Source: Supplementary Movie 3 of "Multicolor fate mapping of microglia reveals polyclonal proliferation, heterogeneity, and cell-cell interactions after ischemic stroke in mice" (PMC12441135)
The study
The authors block the middle cerebral artery of adult female Microfetti mice (Cx3cr1creER/+ R26RConfetti/+) for 30 min, then follow microglia for weeks. Tamoxifen, given six weeks before stroke, makes microglia randomly express one of four fluorescent proteins, which their progeny inherit.

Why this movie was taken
It belongs to a set of live recordings of neighbouring microglia carrying different labels; its title card says the subject is microglial processes. The tissue is an acute 250 µm brain slice made 8 weeks after stroke, perfused at room temperature and filmed by spinning disk confocal. Green is presumably cytoplasmic YFP and magenta cytoplasmic RFP, the paper's colours for these labels elsewhere. Different colours mark cells from different clones. The movie is in numbered parts; part 4 is a time series of a single z-plane. Earlier parts were not checked. Stacks were taken every 1 min for 10–15 min; the last printed clock is 00:10 min. Scale bar 2 µm in the last frame.

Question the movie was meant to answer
How do the processes of differently labelled neighbouring microglia behave relative to each other over several minutes?

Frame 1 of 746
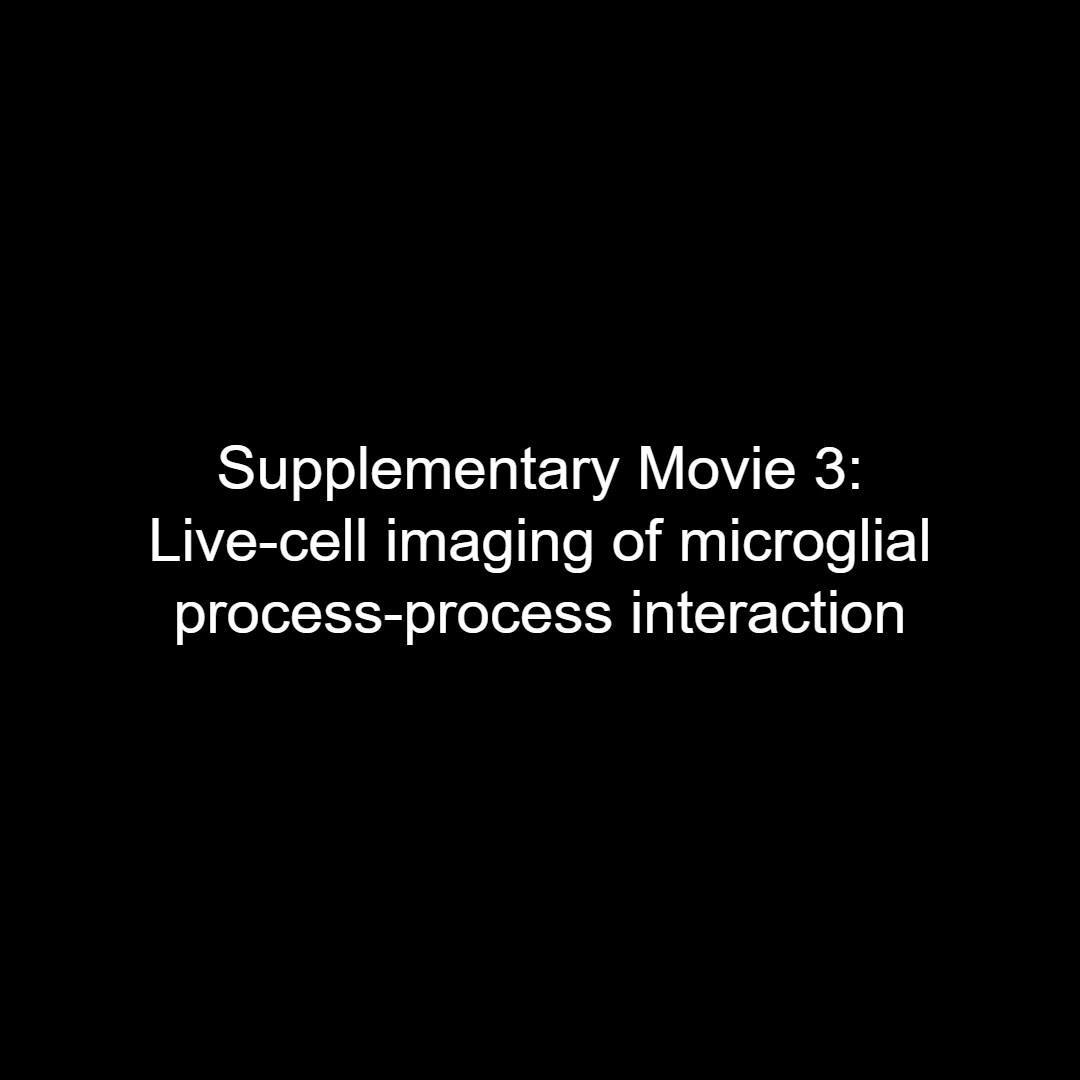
The system is the microglial network of a mouse brain eight weeks after a 30-minute arterial occlusion. Microglia are the brain's resident macrophages. In healthy tissue, other work shows that each soma stays largely in place while actin-driven processes extend and retract by about a micrometre or more per minute, steered partly by purines sensed through P2Y12. Neighbours usually keep separate territories, probably because processes withdraw after touching. Stroke disturbs this tiling: microglia near the injury proliferate, and clonal patches can build up where daughters stay close together.

Here, tamoxifen given before the stroke made Cx3cr1-expressing cells choose one Confetti protein at random, and their progeny inherit it. Presumed YFP and RFP fill the cytoplasm out into fine branches, so a process can be assigned to its clone even where two cells intermingle. The test is whether processes of different clones avoid, touch or follow one another over minutes. Slicing itself releases ATP and can activate microglia, and room temperature probably slows their motility, so speeds may not match those in vivo.

No cell is visible yet: this frame is only a title naming process-process interaction, so it gives no evidence about the microglia's present state or whether they make contact.

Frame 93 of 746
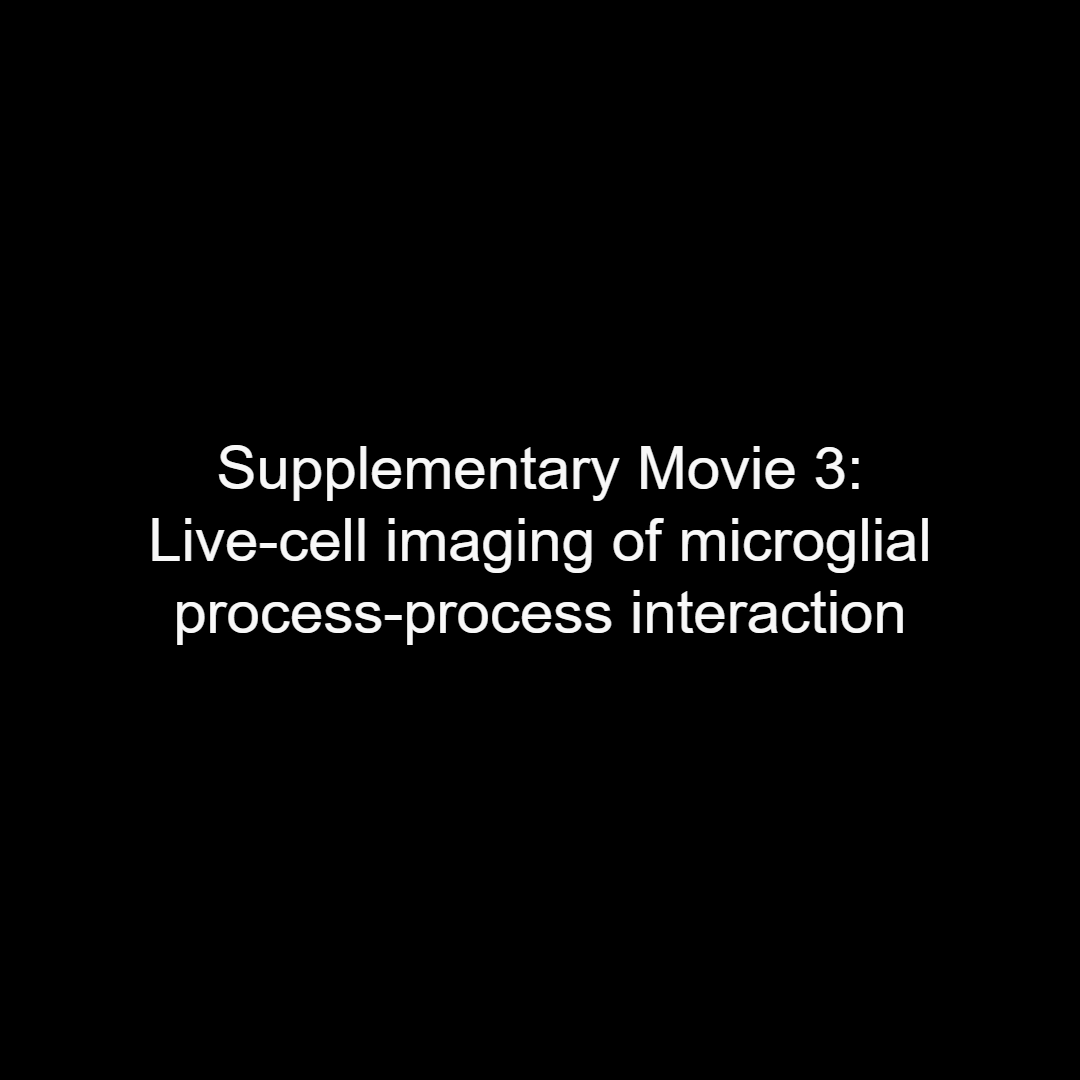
The microglia have still not come into view: the title is unchanged, so no tissue time has been recorded across this interval, and it says nothing about whether processes of different clones meet, avoid or follow one another.

One point will matter once cells appear. A cytoplasmic label shows where each process lies but not its membrane or any adhesion, so two processes lying side by side could be touching or separated by a gap too small for light microscopy to resolve. Behaviour over time will therefore be better evidence than closeness in one image. If a tip repeatedly stops or withdraws on reaching its neighbour, that would favour contact-dependent repulsion; if two processes stay together and move together, that would favour a lasting association, provided the whole slice is not simply drifting. Sampling once a minute could miss brief touches.

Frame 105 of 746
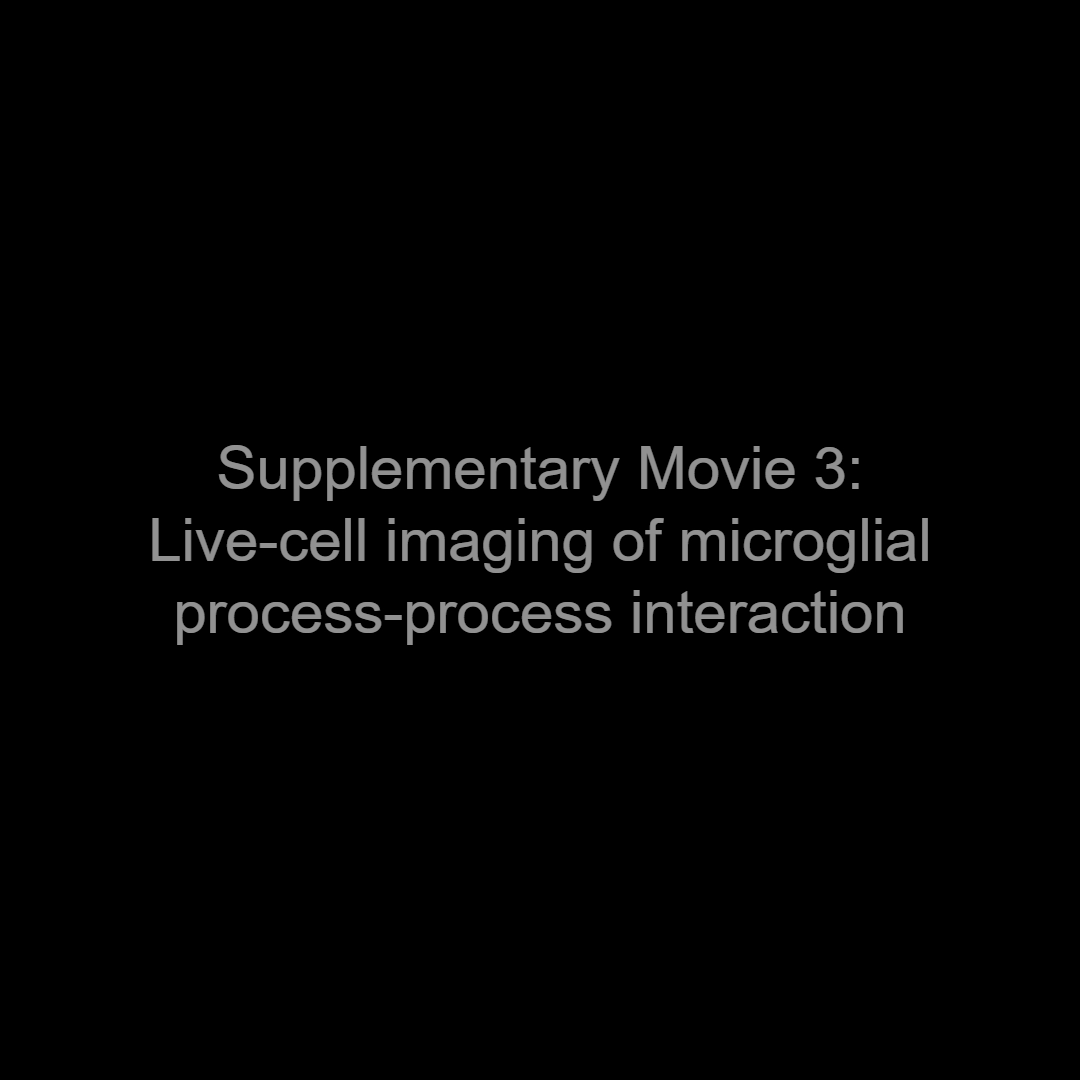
The microglia remain out of view: the title is only fading out, so no tissue time has passed and nothing yet bears on how processes of different clones behave when they meet. The dimming belongs to the title and reports no loss of fluorescent protein from any cell.

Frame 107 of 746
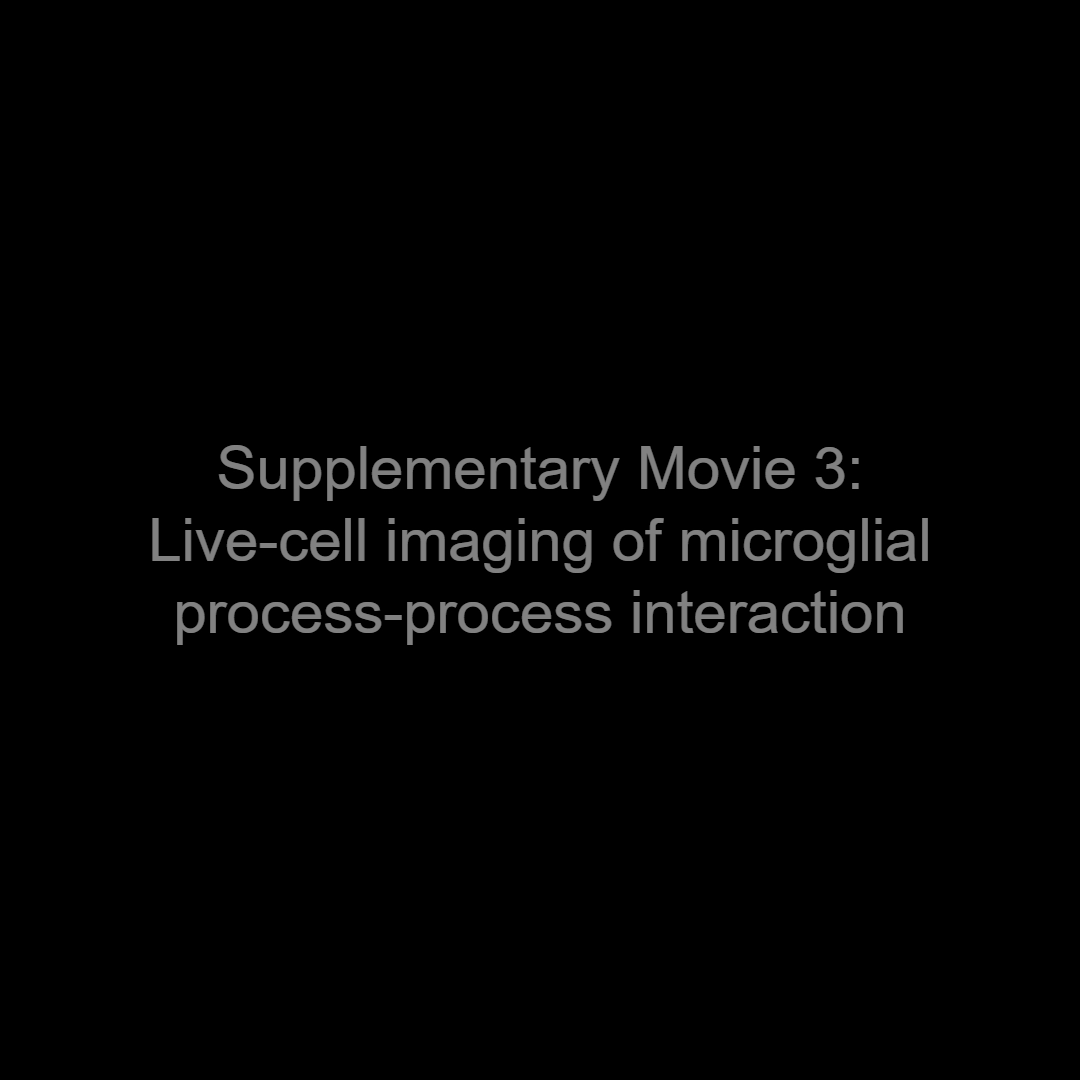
The microglia are still not in view: the title has only faded a little further, so no tissue time has passed and the frames add nothing on whether processes of different clones repel, touch or stay together. The expectations set out earlier, withdrawal after contact against lasting association, remain untested until labelled processes appear.

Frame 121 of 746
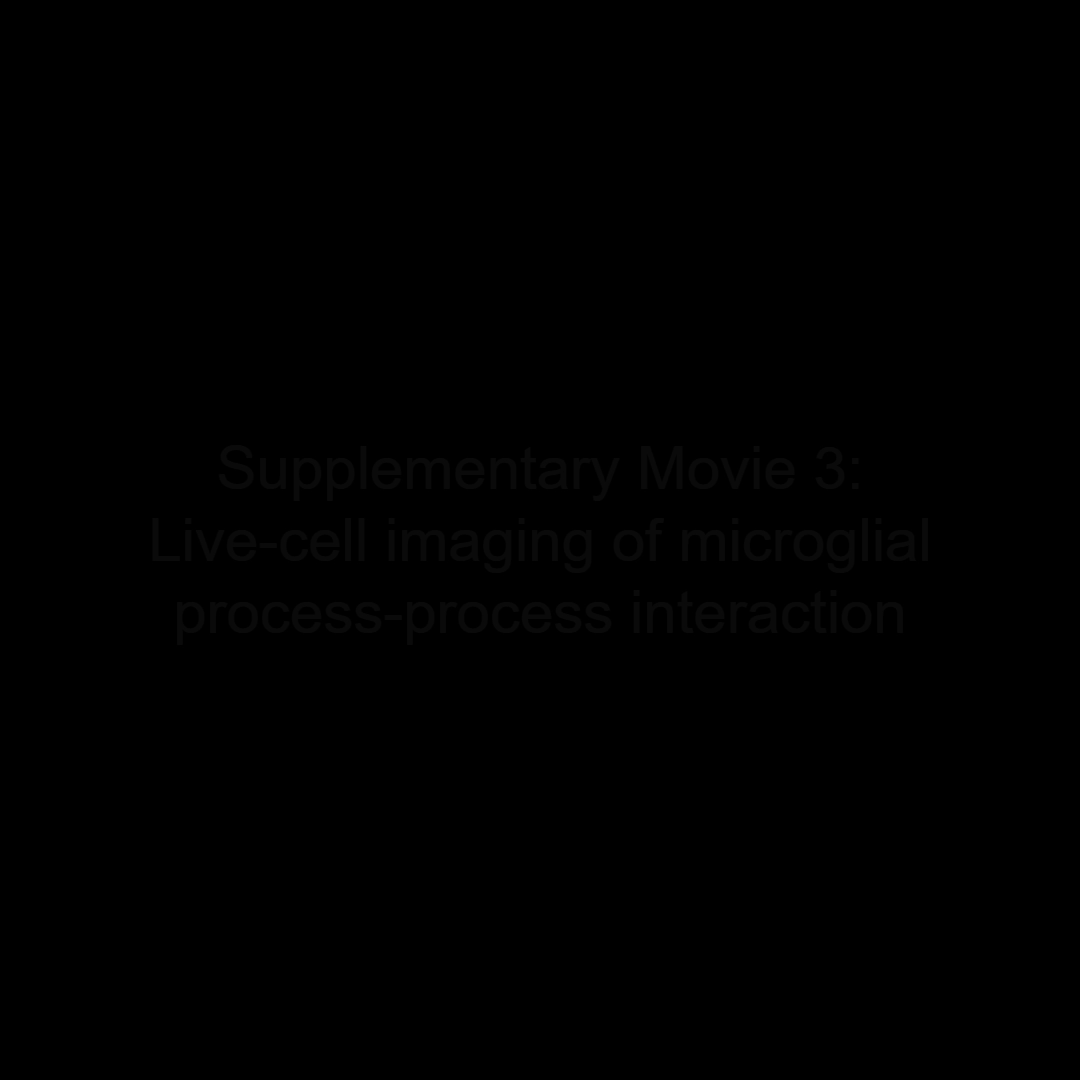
The microglia have yet to appear: the title has now almost faded to black with no labelled cell behind it, so no tissue time has passed and the question of how processes of different clones behave on meeting is still open. The darkness is an edit between title and data, and says nothing about how many microglia carry a label or how densely they fill this tissue.

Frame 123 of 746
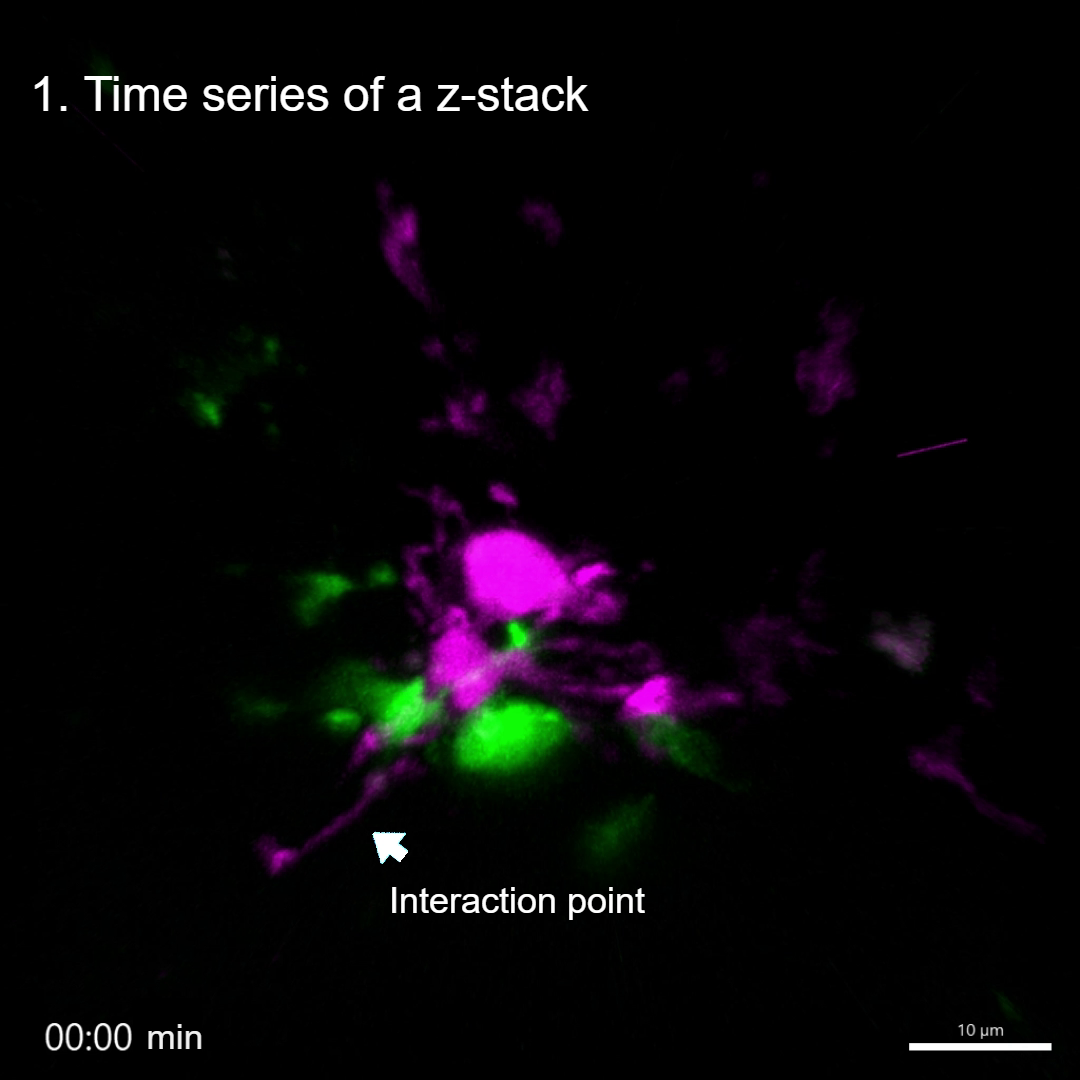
Two microglia of different clones sit unusually close together, with their territories interlocked rather than tiled. An RFP soma about 7 µm across lies roughly 12 µm, centre to centre, from a YFP body that is probably a second soma, whereas microglia in healthy cortex are usually tens of micrometres apart. Because their labels differ, they are unlikely to be daughters of one labelled cell, so two lineages probably came to share this space after the stroke, by proliferation or migration.

The RFP cell sends thick branches into the gap and past its YFP neighbour. One thin process runs on for about 12 µm to a swollen tip, near the authors' marked interaction point. RFP and YFP signals overlap along some branches, but if this is a flattened stack, those branches may cross at different depths. This is time 00:00, so contact, withdrawal and lasting association all remain possible.

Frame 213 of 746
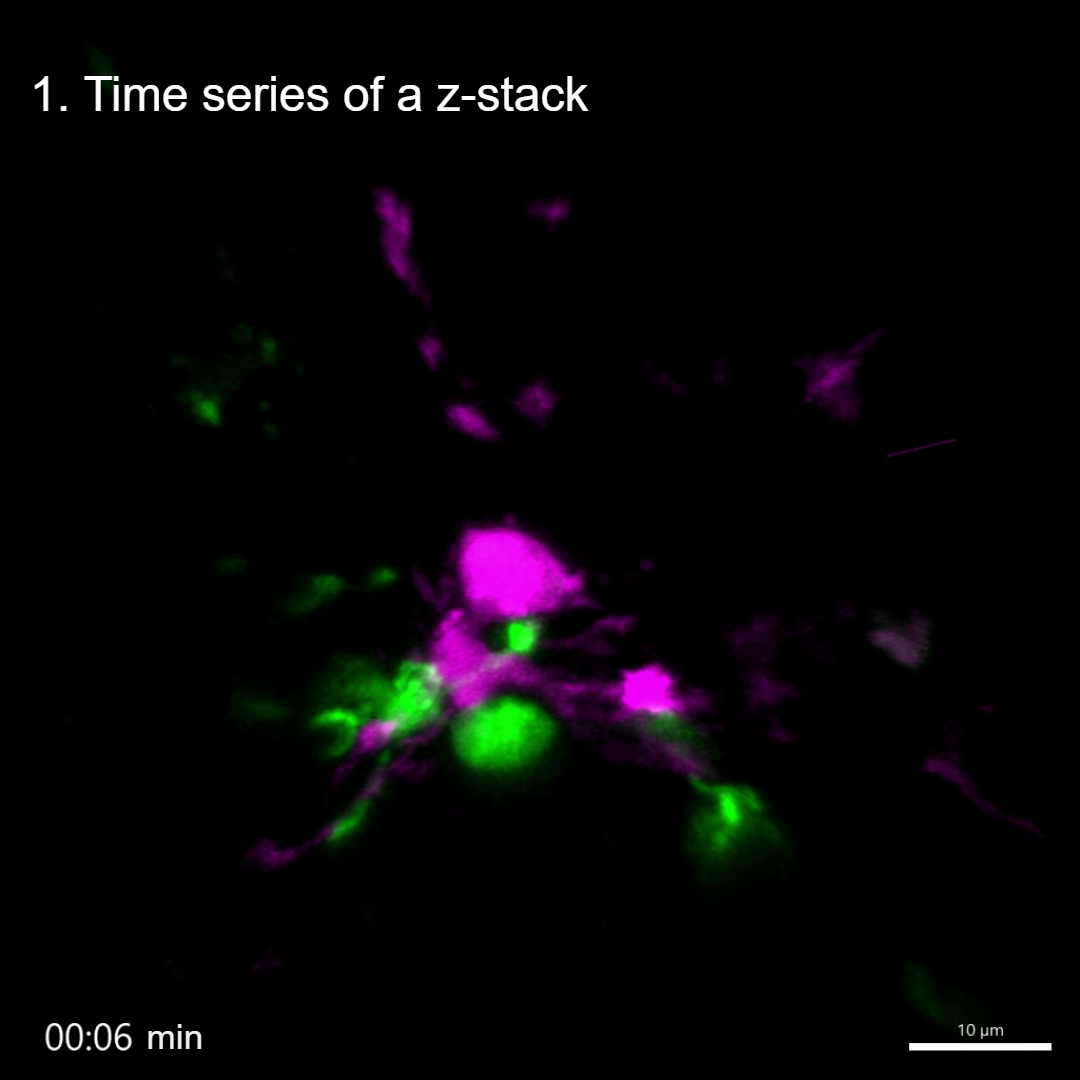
The YFP microglia extends a thin process along its RFP neighbour's existing branch, and the RFP branch does not withdraw. At 0 min a faint YFP thread already leads from the YFP branch to a weak tip near the start of the thin RFP process. YFP is first clear at the interaction point at 1 min, and the tip then advances about 3.5 µm by 6 min, roughly 0.7 µm/min on average and fastest in the first two minutes, consistent with actin-driven growth. The thread stays continuous back to its cell, so this is one process lengthening. The RFP branch keeps its far end, though its shaft dims at times. This favours following or lasting association over contact repulsion, although in a z-stack view the two could still lie at different depths.

Elsewhere the cells remodel selectively while both bodies stay put. The RFP soma loses most of its short upper projections, and its long side branch condenses into a compact bulb between 5 and 6 min. A YFP ending beyond the YFP soma fades by 3 min while another, about 9 µm away, emerges faintly at 3 min and swells. Another YFP tip curls into a cup by 6 min; this resembles a phagocytic cup, but no cargo is visible.

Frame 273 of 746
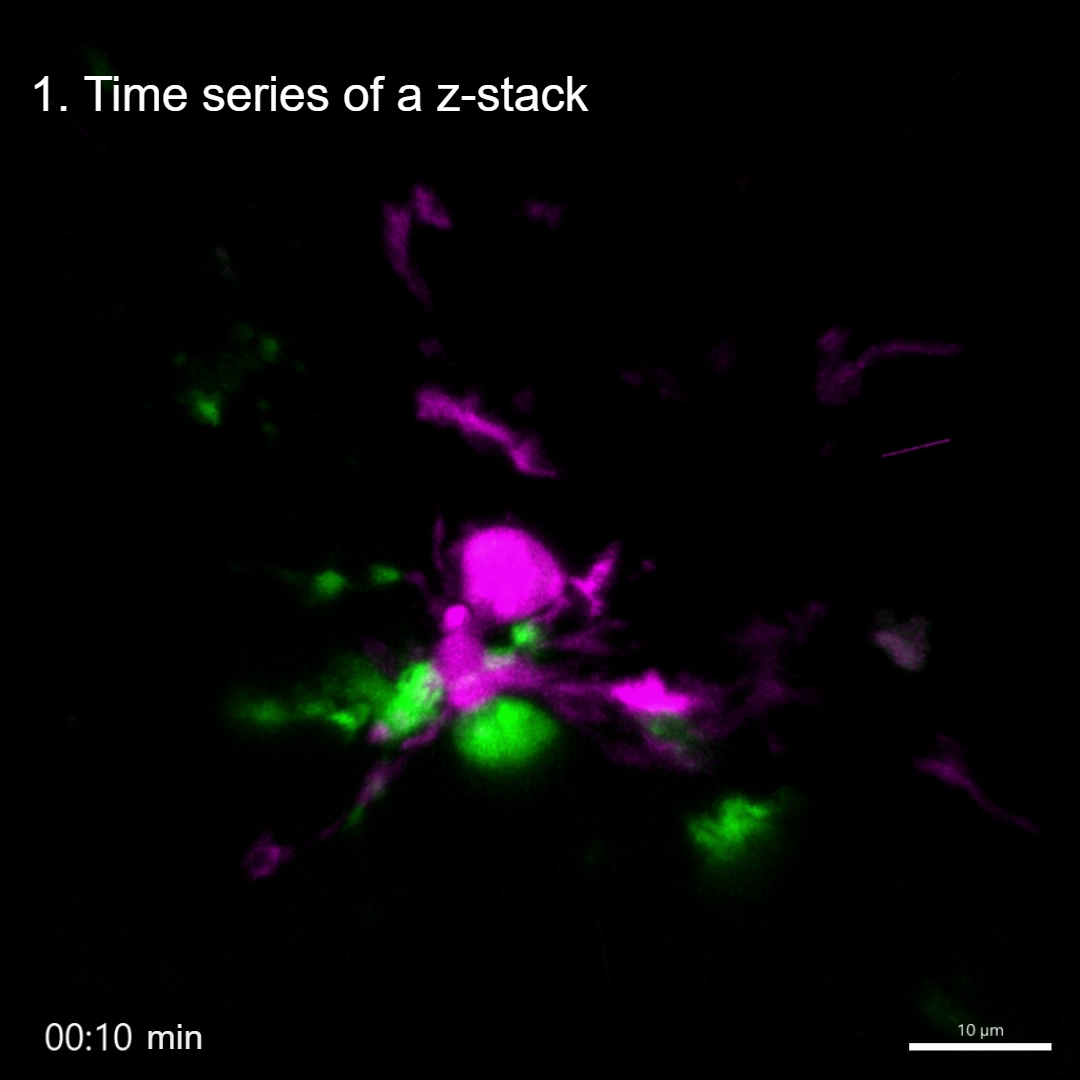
The YFP process thins along the RFP branch more than it lets go. Between 6 and 7 min it loses about half its signal there and its tip slips back by about 1.5 µm, faster than its average advance. It then changes little to 10 min, remaining a faint, beaded process joined to its cell, while the RFP branch stays extended and rounds its tip into a small ring. This suggests one-sided, partly reversible sampling that leaves a foothold. Contact-induced withdrawal remains possible, but YFP had advanced alongside RFP for minutes first. The lower YFP ending also loses its thin link toward an RFP branch by 9 min.

Both cells recycle protrusions, probably through actin turnover, while their bodies stay put. The YFP cup opens out by 7 min and its lower arm is gone by 9 min, so completed engulfment is not supported. The RFP bulb spreads out again, making its condensation temporary. The RFP soma regrows projections at 9–10 min. Above it, an RFP segment lengthens from about 4 to 11 µm, and a distant RFP process also extends. Growth and loss at once argue against a general collapse or simple slice drift.

